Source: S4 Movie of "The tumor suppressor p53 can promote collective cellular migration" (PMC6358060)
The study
The authors compare human carcinoma cells with and without p53 (bladder carcinoma EJ and colorectal carcinoma HCT116) in different migration assays, including Boyden chambers, confluent 2D cell layers and 3D multicellular spheroids embedded in collagen.

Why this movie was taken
It belongs to the 3D spheroid assay, used to mimic a tumor more closely. HCT116 cells were grown for 48 h in ultra-low attachment wells to form spheroids, placed in 1.5 mg/ml collagen, left about 1 h at 37°C for the collagen to set, then filmed on a Leica DMI8 microscope. Two panels side by side: left, wild-type spheroid (label HCT p53+/+); right, p53-null spheroid (label HCT p53-/-). Grayscale transmitted-light images; no fluorescent marker is mentioned for this assay. The printed clock runs from 00:00 to 09:10, read as hours:minutes, which fits 56 frames about 10 min apart. Scale bar 100 µm in each panel.

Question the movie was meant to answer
Do cells move from the spheroid into the surrounding collagen, when and how, and does this differ between spheroids with and without p53?

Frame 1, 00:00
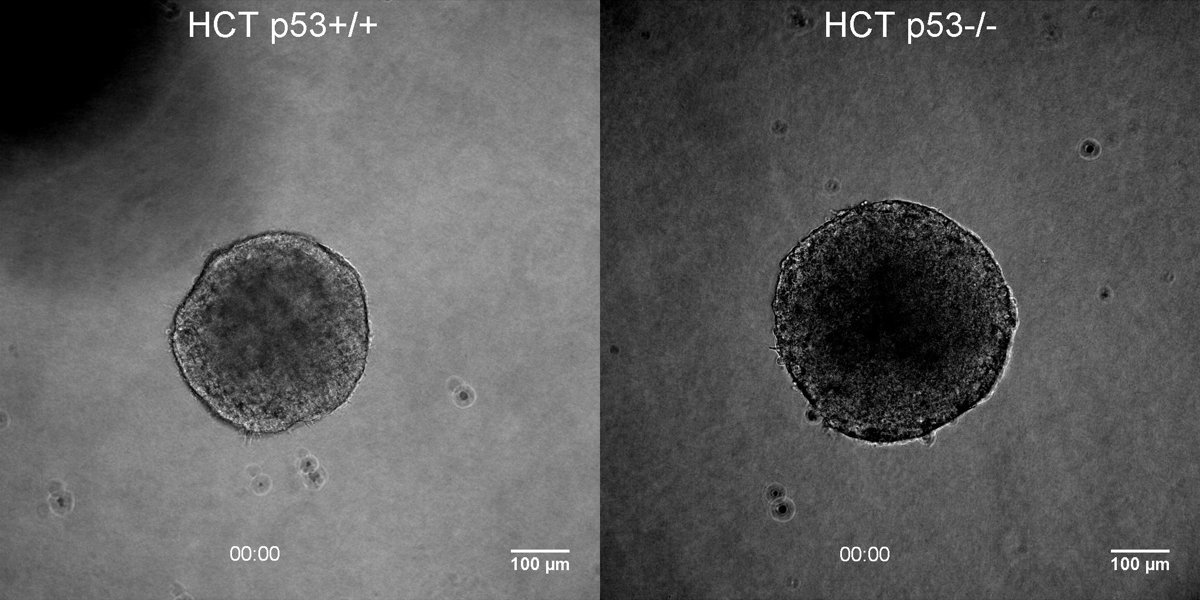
Each spheroid is a small model tumor: HCT116 colon carcinoma cells that, denied a surface to attach to, have bound one another, in epithelial cells mainly through E-cadherin junctions, and packed into a ball. Collagen I now offers the rim cells a fibrous matrix to grip through integrins and pull on with actomyosin. To invade, they must loosen or keep their neighbour contacts and squeeze through, or digest, the mesh. p53 normally restrains proliferation and promotes death of damaged cells; in other systems its loss also alters Rho-family signalling, adhesion and motility, so the comparison asks whether it holds cells in the mass.

At the start, both spheroids are still cohesive, with a smooth, continuous boundary and no stream of cells leaving. Fine, short spikes already project from parts of both rims, most clearly at the lower edge of the wild-type one; they are probably protrusions probing or gripping collagen. The p53-null spheroid is wider, about 410 against 330 µm, and more opaque, which fits more cells or a thicker mass, though illumination differs between panels and seeding number could explain the size. The few round bodies in the gel are probably cells or debris shed during embedding, so they should not be counted as invasion.

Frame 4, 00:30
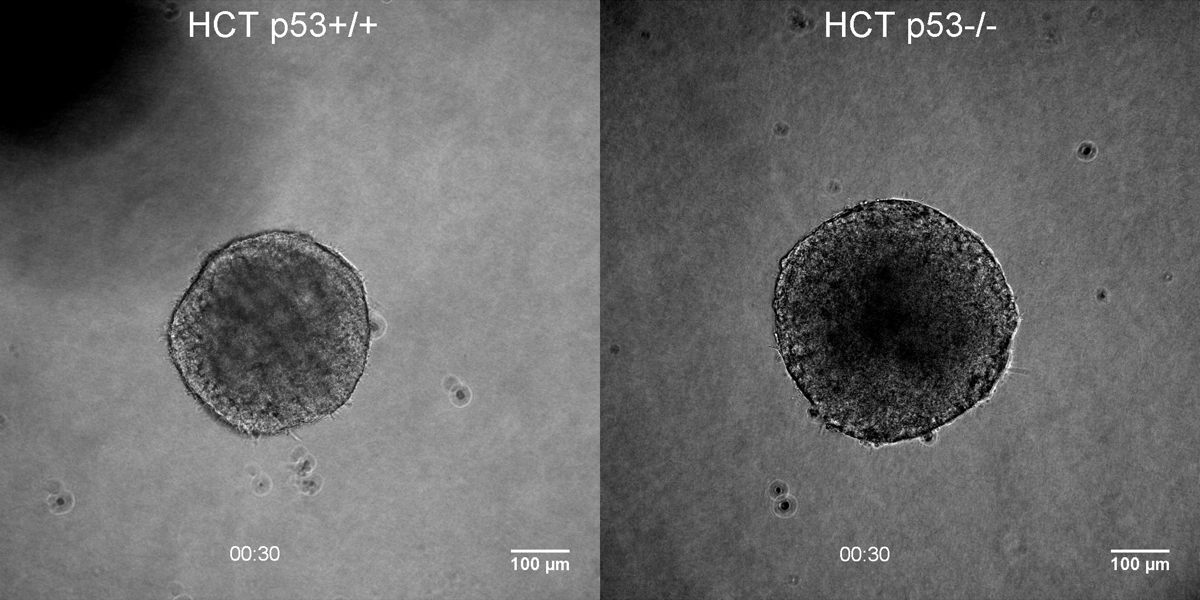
The rim cells are now engaging the collagen: they extend thin protrusions and probably pull on the matrix, but do not yet migrate. On the wild-type spheroid the short spikes become more numerous along the sides and lower rim, and one near the bottom lengthens over successive frames. The p53-null rim also sends out thin processes, the longest at its lower right edge. Actin polymerization probably drives these extensions, with integrins gripping fibres.

Around the p53-null spheroid, several bodies embedded in the gel shift inward by a few micrometres from opposite sides, which stage drift alone cannot explain. Actomyosin traction passed through the collagen is the likely cause, although late gel settling is possible. Inward movement is less consistent around the wild-type one.

A rounded, pale body also emerges at the wild-type spheroid's right edge; it may be a large bleb or an extruded cell, partly out of focus. Both masses keep nearly the same size and a continuous boundary, so neither has begun clear invasion.

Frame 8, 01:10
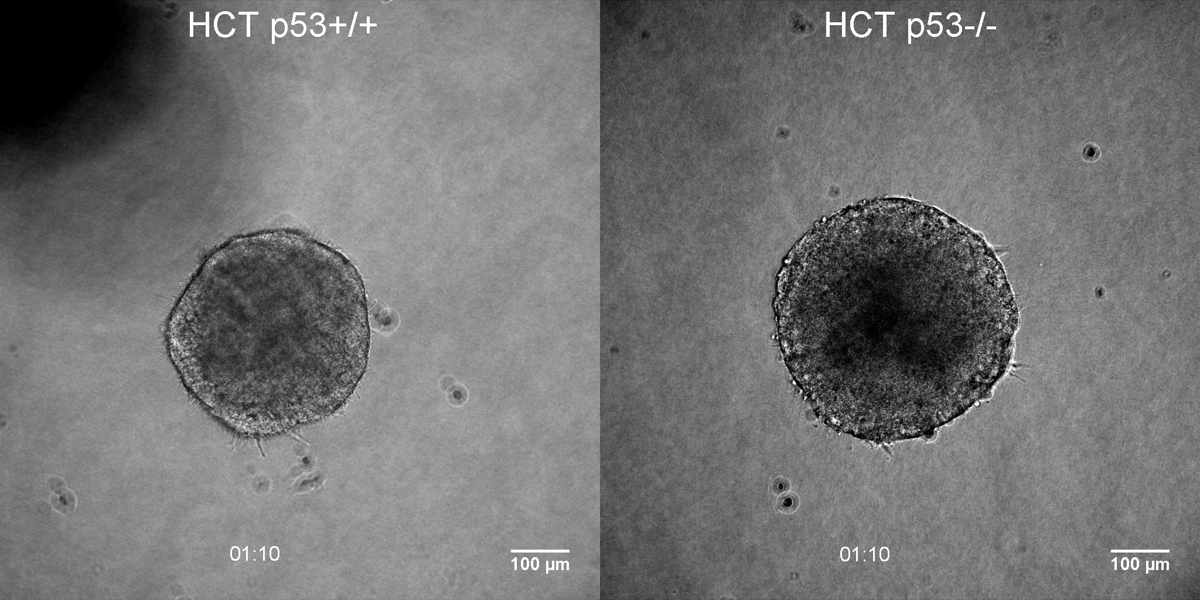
Rim cells of both spheroids now put out longer, more stable protrusions, but their cell bodies stay in the mass, so this is still anchoring and probing rather than invasion. On the wild-type spheroid, a second long process appears at the lower rim within about 10 minutes, reaches roughly 35–50 µm, and persists beside the earlier one. Such fast, straight extension fits actin-driven growth, probably along collagen fibres. The p53-null rim forms shorter spike clusters at several sites, and its edge grows more knobbly, perhaps from blebbing or loosening surface cells, though a focus shift could contribute.

Most bodies in the gel around the p53-null spheroid creep inward again, and some around the wild-type one now do too, which supports traction through the matrix.

The pale body beside the wild-type spheroid moves about 15 µm outward and shows a dark centre, making a loose or extruded cell likelier than a bleb. One nearby gel-embedded cell becomes elongated and ragged, so it is probably alive and remodelling its surface.

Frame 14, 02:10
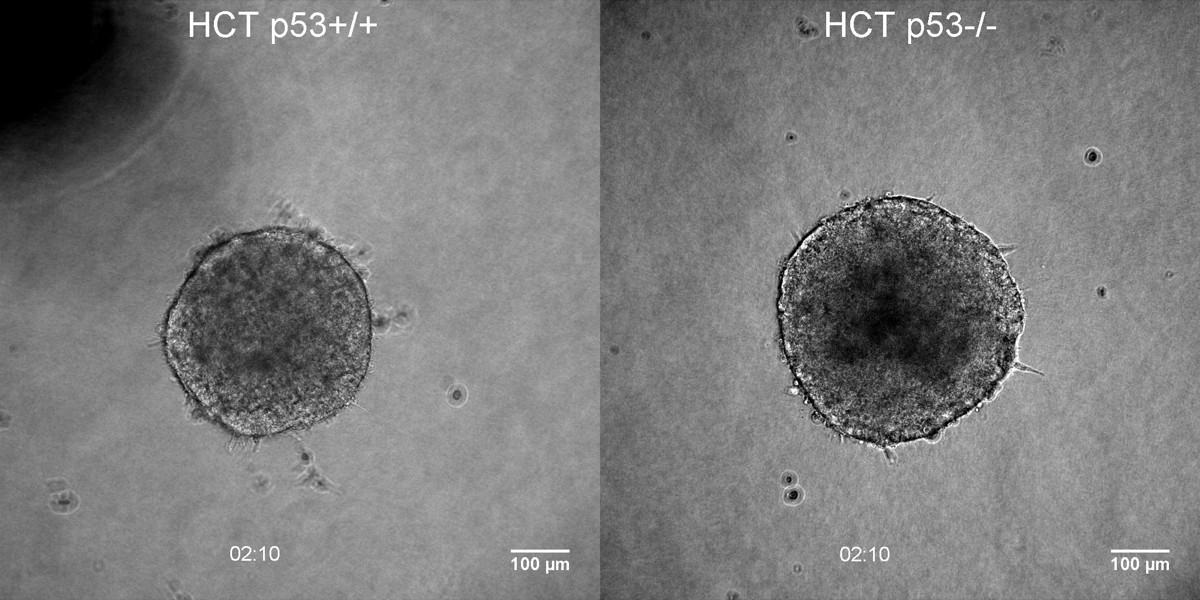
The wild-type spheroid is moving from probing to pushing cell material past its boundary. From about 01:30, pale, irregular bulges build up along its top and upper-right rim, and the loose body on its right becomes a lobed group extending about 70 µm. These are probably cells, still partly attached, advancing above or below the focal plane, though clustered blebs remain possible. The rim also becomes rounder and slightly wider.

Its protrusions turn over: the two long lower processes shorten after about 01:40, so the earlier "stable" held only briefly, while new ones thicken at the lower left.

The p53-null rim still sends out mainly spikes, the longest now about 45 µm, with no comparable bulges. Gel bodies above, below and left of it keep converging, suggesting it pulls on collagen without releasing cells.

Below the wild-type spheroid, the ragged gel-embedded cell branches and by 02:10 extends a process away from the mass, so it is alive and probably gripping collagen. A round gel cell to the right stays compact with one dark centre, which shows that not every cell in the gel has engaged the fibres.

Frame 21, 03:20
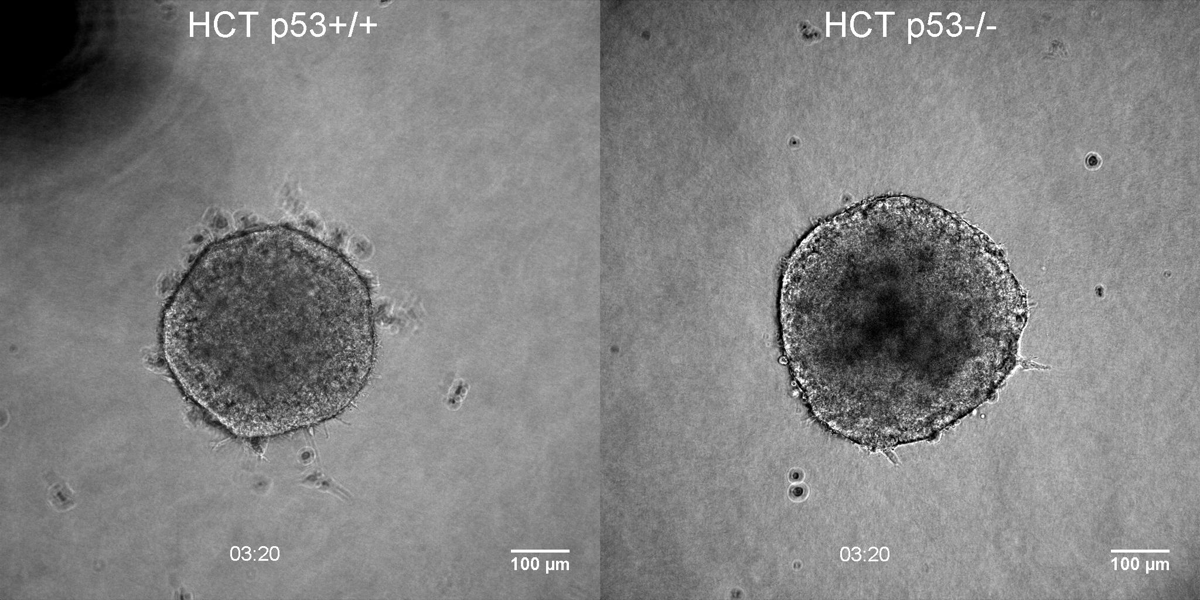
The wild-type spheroid is now loosening at its surface: the bulges along its upper rim resolve into separate rounded bodies with dark centres. One at the upper right is distinct by about 02:30 and clear of the rim by 02:50, and others line the upper left. Their discrete, cell-like form makes partly detached cells likelier than clustered blebs, though extruded dying cells remain possible. The group on the right frays outward, while the lower rim extends a long process again. Below it, the branched gel-embedded cell, of uncertain origin, lengthens its processes away from the spheroid by about 20 µm, probably along collagen.

The p53-null spheroid still holds its cells. Its lower-right protrusion persists and its right edge bulges slightly, while gel bodies above and below keep creeping inward, consistent with continued pulling.

The round gel cell to the right of the wild-type spheroid abruptly elongates at 02:20 and stays lobed. No separate daughters appear, so blebbing or a first attempt to spread explains it as well as division.

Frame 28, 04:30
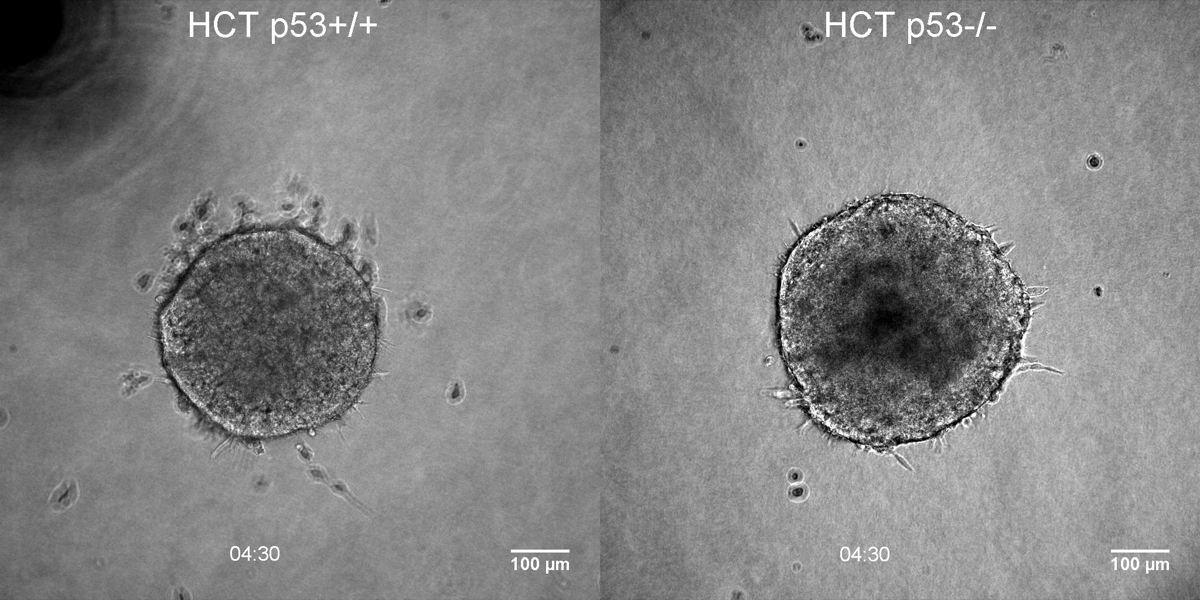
The wild-type spheroid is now releasing cells into the collagen. Bodies that lined its upper rim move outward and spread apart, with others close behind in a short file at the upper left. The cell at the left shoulder advances about 40 µm. The lower-left body and the right-hand group clear the rim and move roughly 45–50 µm in 70 minutes, about 0.7 µm/min. Such sustained outward travel, with changing lobes, favours living, migrating cells over dying extruded ones. Their rounded, lobed form suggests actomyosin-driven, amoeboid-like movement. It does not show that they lost their junction proteins: in another collagen assay, HCT116 cells leaving spheroids kept E-cadherin (PMC4673294). Below, the branched cell and neighbouring bodies align into a chain whose tip advances about 40 µm, perhaps along a shared collagen track.

The p53-null rim grips the gel at more sites: spikes multiply on both flanks, and the lower-right one reaches about 70 µm from a broad base. A thick process grows out at the lower left, and one small body leaves the rim nearby, possibly a fragment or cell, but no cell stream follows.

The lobed gel cell becomes one compact body by 03:40, so it changed shape and did not divide.

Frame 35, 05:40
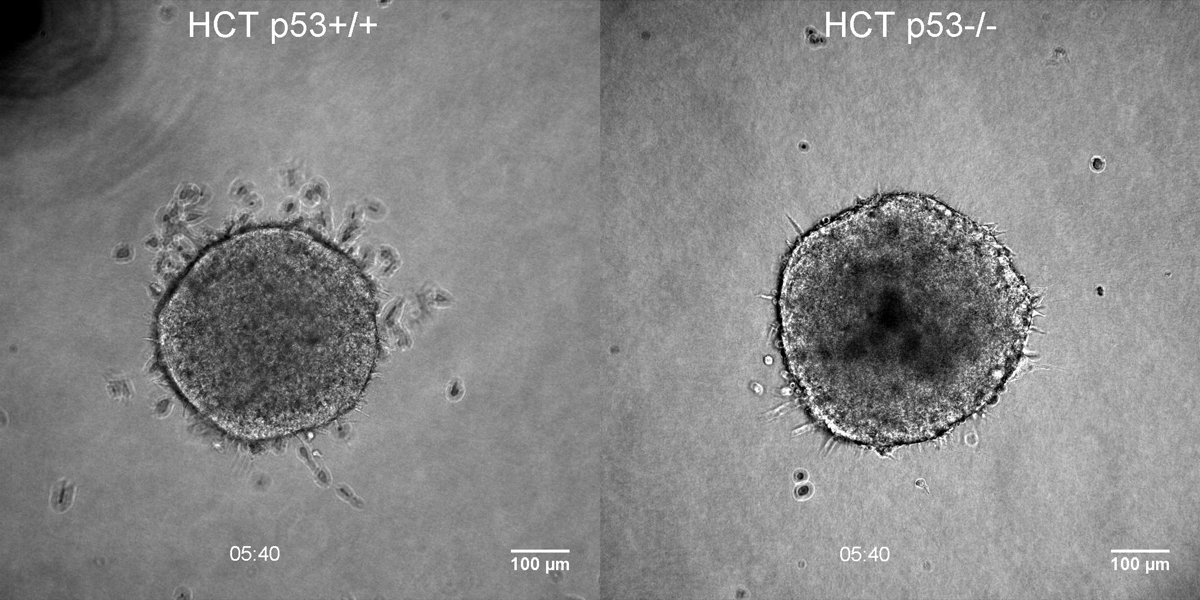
The wild-type spheroid keeps feeding cells into the collagen, and release now spreads to more of its rim. New cells cross the right flank by about 05:20, behind an earlier group that has moved about 45 µm outward, and others join the loose file at the upper left. The left-shoulder cell travels alone and nearly round, covering about 60 µm (0.8–0.9 µm/min), as expected if contractility drives it with little adhesion.

Other cells near the rim are elongated and point outward, so the earlier amoeboid reading covers only part of the escape; these probably grip fibres through integrins. In the chain below, the leading process shortens and two elongated cells separate with little net advance.

The p53-null spheroid still holds its mass, but its processes start to break. At 04:40 a spike about 50 µm long below it vanishes between two frames, and a tailed body about 15 µm across lies where its tip was. By 05:20 a process of about 75 µm at the lower left also splits into pieces. These bodies are therefore probably torn-off process tips, though small whole cells are possible. The long lower-right protrusion shortens while spikes persist elsewhere. Gel bodies creep inward by only a few micrometres, so pulling continues weakly at most.

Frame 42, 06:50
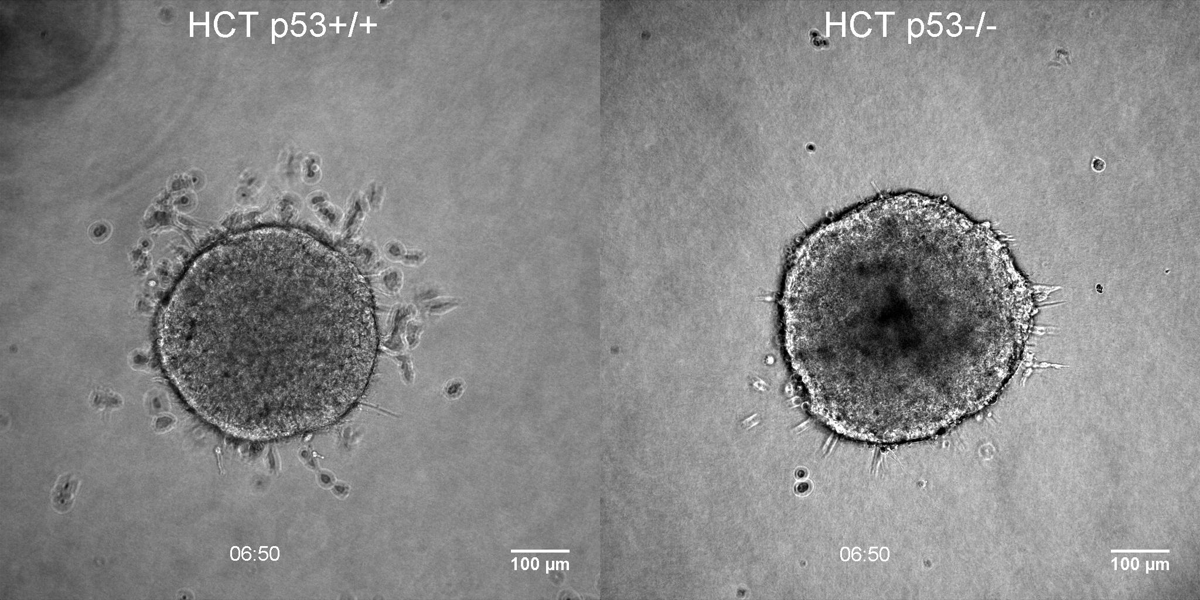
The wild-type cells keep leaving, but they now switch shape and pace rather than simply accelerating. The left-shoulder cell stays rounded and covers about 50 µm, most of it before 06:20, then slows. At the upper left, the file draws away from the rim while stretched, thread-like connections persist behind it. These may be trailing cells, tethers or residual junctions, suggesting that detachment here is partial. Right-flank cells elongate outward, and a new straight protrusion of roughly 60 µm grows from the lower-right rim by about 06:20. Below, the same three cells remain in the chain: the outer two grow rounder and the tip retracts, so a cell can probably alternate between fibre-gripping and rounded states.

The p53-null spheroid mainly extends and loses protrusions: right-flank spikes lengthen to about 50 µm while the upper-left one withdraws. At the lower left, another process of about 60 µm parts at about 06:10, and its outer half stays in the gel as an elongated body, so this too looks like breakage rather than a cell walking out. A round body about 30 µm across drifts roughly 30 µm from the lower right and may be a cell or a large bleb. Cell release is therefore possible but unproven, far below the wild-type outflow.

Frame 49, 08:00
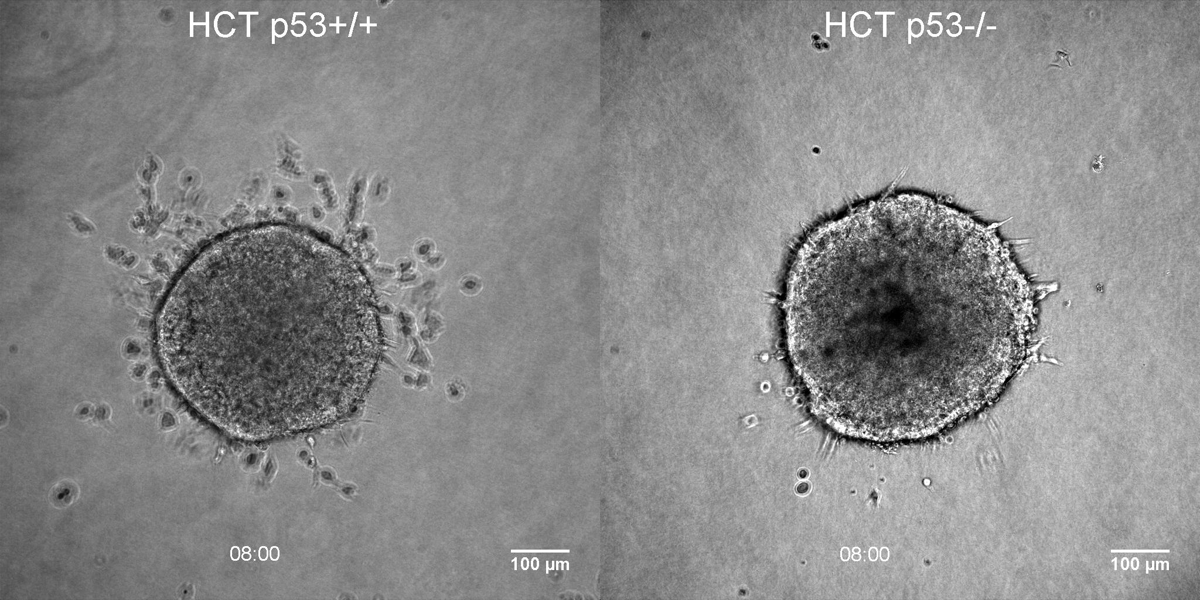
The wild-type cells are spreading farther apart in the collagen and reshaping as they go, in both directions. The left-shoulder cell, rounded until now, elongates by about 07:40 and advances roughly 35 µm in 70 minutes. On the right flank, an elongated outer cell rounds up by about 07:10 and then separates, ending some 45 µm farther out. These opposite switches support cells alternating between gripping fibres and moving by contractility, without division. At the upper left, the clustered file rearranges into a narrow radial chain, so neighbours probably keep some contacts or share a collagen track. The lower-right protrusion retracts without a cell following it.

The p53-null rim still favours protrusion over release: new spikes form along its top and upper right, while some on the right flank thicken. At 07:50 a spike about 75 µm long below the rim disappears within one frame, and a ragged body appears where its tip had been. That is too abrupt for migration at the wild-type speeds and repeats the losses at 04:40 and 05:20, so a torn process is the likeliest reading. The bodies shed earlier at the lower left drift about 10–20 µm back toward the rim after 07:10, unlike the outward-moving wild-type cells.

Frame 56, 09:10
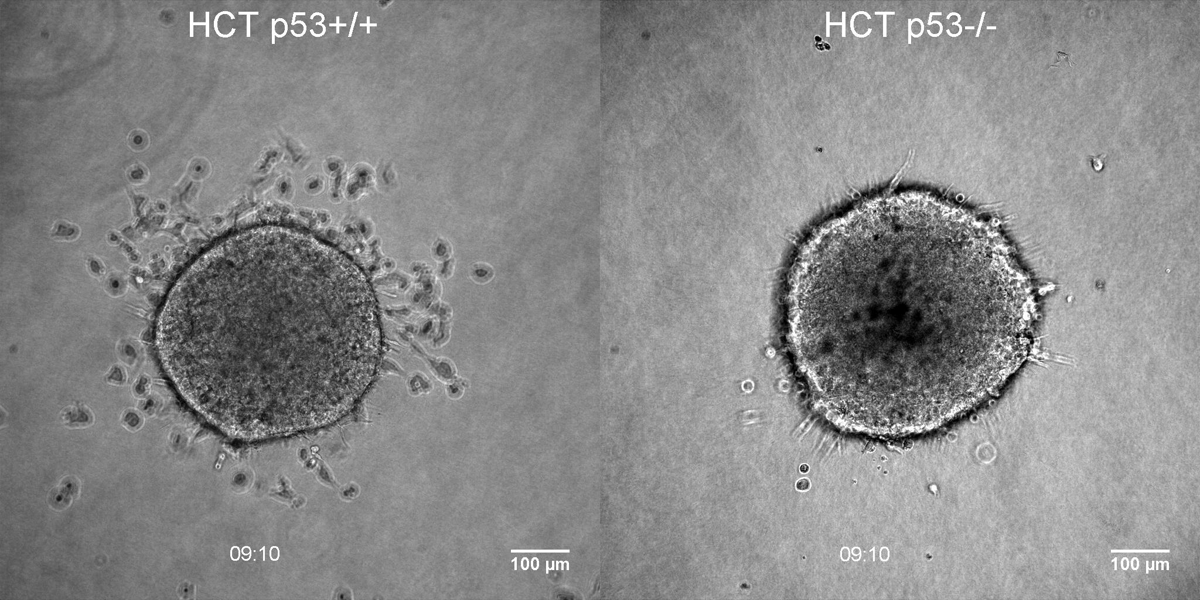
The wild-type spheroid is still releasing cells, and its front is now nearly 200 µm from the rim. At the upper left, the radial chain breaks up: its outer cell rounds and moves about 50 µm away, so contacts there were temporary. Several upper cells also compact into round bodies, while the outermost right-flank cell turns from round to spindle-shaped by about 08:20. On the lower-right flank, cells stretch into a line, probably sharing a fibre path. Its front cell reaches, at about 08:40, the blebbing gel cell present since the start, so that round body is not the leader. Release thus mixes single and file-like movement.

The p53-null spheroid still anchors more than it disperses. Its top process shortens briefly, then regrows to about 75 µm, while some right-flank spikes shorten. At the lower left, one round body moves outward by about 30 µm but its neighbour barely shifts, so these bodies wander rather than migrate together. The ragged body below slides back toward the rim by about 50 µm between 08:20 and 08:50 and breaks up. This fits collagen or a residual strand still under tension, and supports the torn-process reading.

Over nine hours, p53-positive cells disperse far more, but one pair of differently sized spheroids cannot establish p53 as the cause.

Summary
Each spheroid is a model tumor in which HCT116 cells bind one another and the surrounding collagen, so invasion depends on the balance between cohesion and grip. Both began smooth-edged (00:00), then extended thin protrusions, probably actin-driven, while bodies in the gel crept inward, consistent with traction. From 01:30 the wild-type rim bulged, and by about 02:30–03:00 the bulges had resolved into cell-like bodies. Cells clearly left by 04:30, then from more of the rim, at up to 0.8–0.9 µm/min. They travelled singly and in loose files, and several switched between rounded and elongated shapes. By 09:10 the front was nearly 200 µm out, although the main mass persisted and widened by roughly 10–15%.

The p53-null spheroid kept extending and losing protrusions, up to about 75 µm. From 04:30 a few small bodies came off its lower side; several appeared where a process had just broken, so most are probably fragments, though some may be cells.

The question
The movie answers clearly for these two spheroids, partly for p53. Cells do enter the collagen. Wild-type cells emerge after 1.5–3 h of probing and are clearly outside at 04:30; at 06:50 and 09:10 they are more numerous and farther away, as single cells and temporary files. At the same times, the p53-null spheroid mainly shows spikes and a few loose bodies; at the end, material outside its rim, spikes included, covers about a quarter of the wild-type area. So here p53-positive cells disperse more, opposite to the restraint proposed at the start. However, this is one pair, differing in size and perhaps in thickness and local gel. Nine hours also cannot separate a block from a delay: in the study's bladder-carcinoma movie, the spheroid with p53 off releases cells too, clearly by about 6 h and later than the one with p53 on. Adhesion, contractility and p53 activity were not measured, so cause and mechanism remain open.

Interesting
1. The p53-null spheroid seems to pull without releasing. Gel bodies around it end roughly 25–60 µm closer to its centre, against about 20–35 µm for two around the wild type. In another study p53-null HCT116 cells also bundled collagen more than wild-type ones (PMC5342086). Moderately sure of the displacement, less of the meaning: spheroid size and gel settling matter, and glioblastoma spheroids draw collagen in by surface tension before any cell migrates (PMC11069407). Test with size-matched spheroids, beads for traction mapping and myosin inhibition.

2. The p53-null processes break. At 04:40, 05:20, 06:10 and 07:50 a long process is lost or parted, leaving bodies along its course or at its tip. Perhaps the tip stays anchored while the cell body cannot follow. Fairly sure of the sequence, not of whether the pieces hold nuclei. Test with a nuclear and a membrane label, and E-cadherin blocking.

3. Escaped wild-type cells change shape both ways, for example the left-shoulder cell elongating near 07:40, and a right-flank cell rounding near 07:10 and elongating again by 08:20. This suggests plastic migration modes. The changes are fairly certain, the mechanism is not. Test with Lifeact imaging plus ROCK, integrin or protease inhibitors.

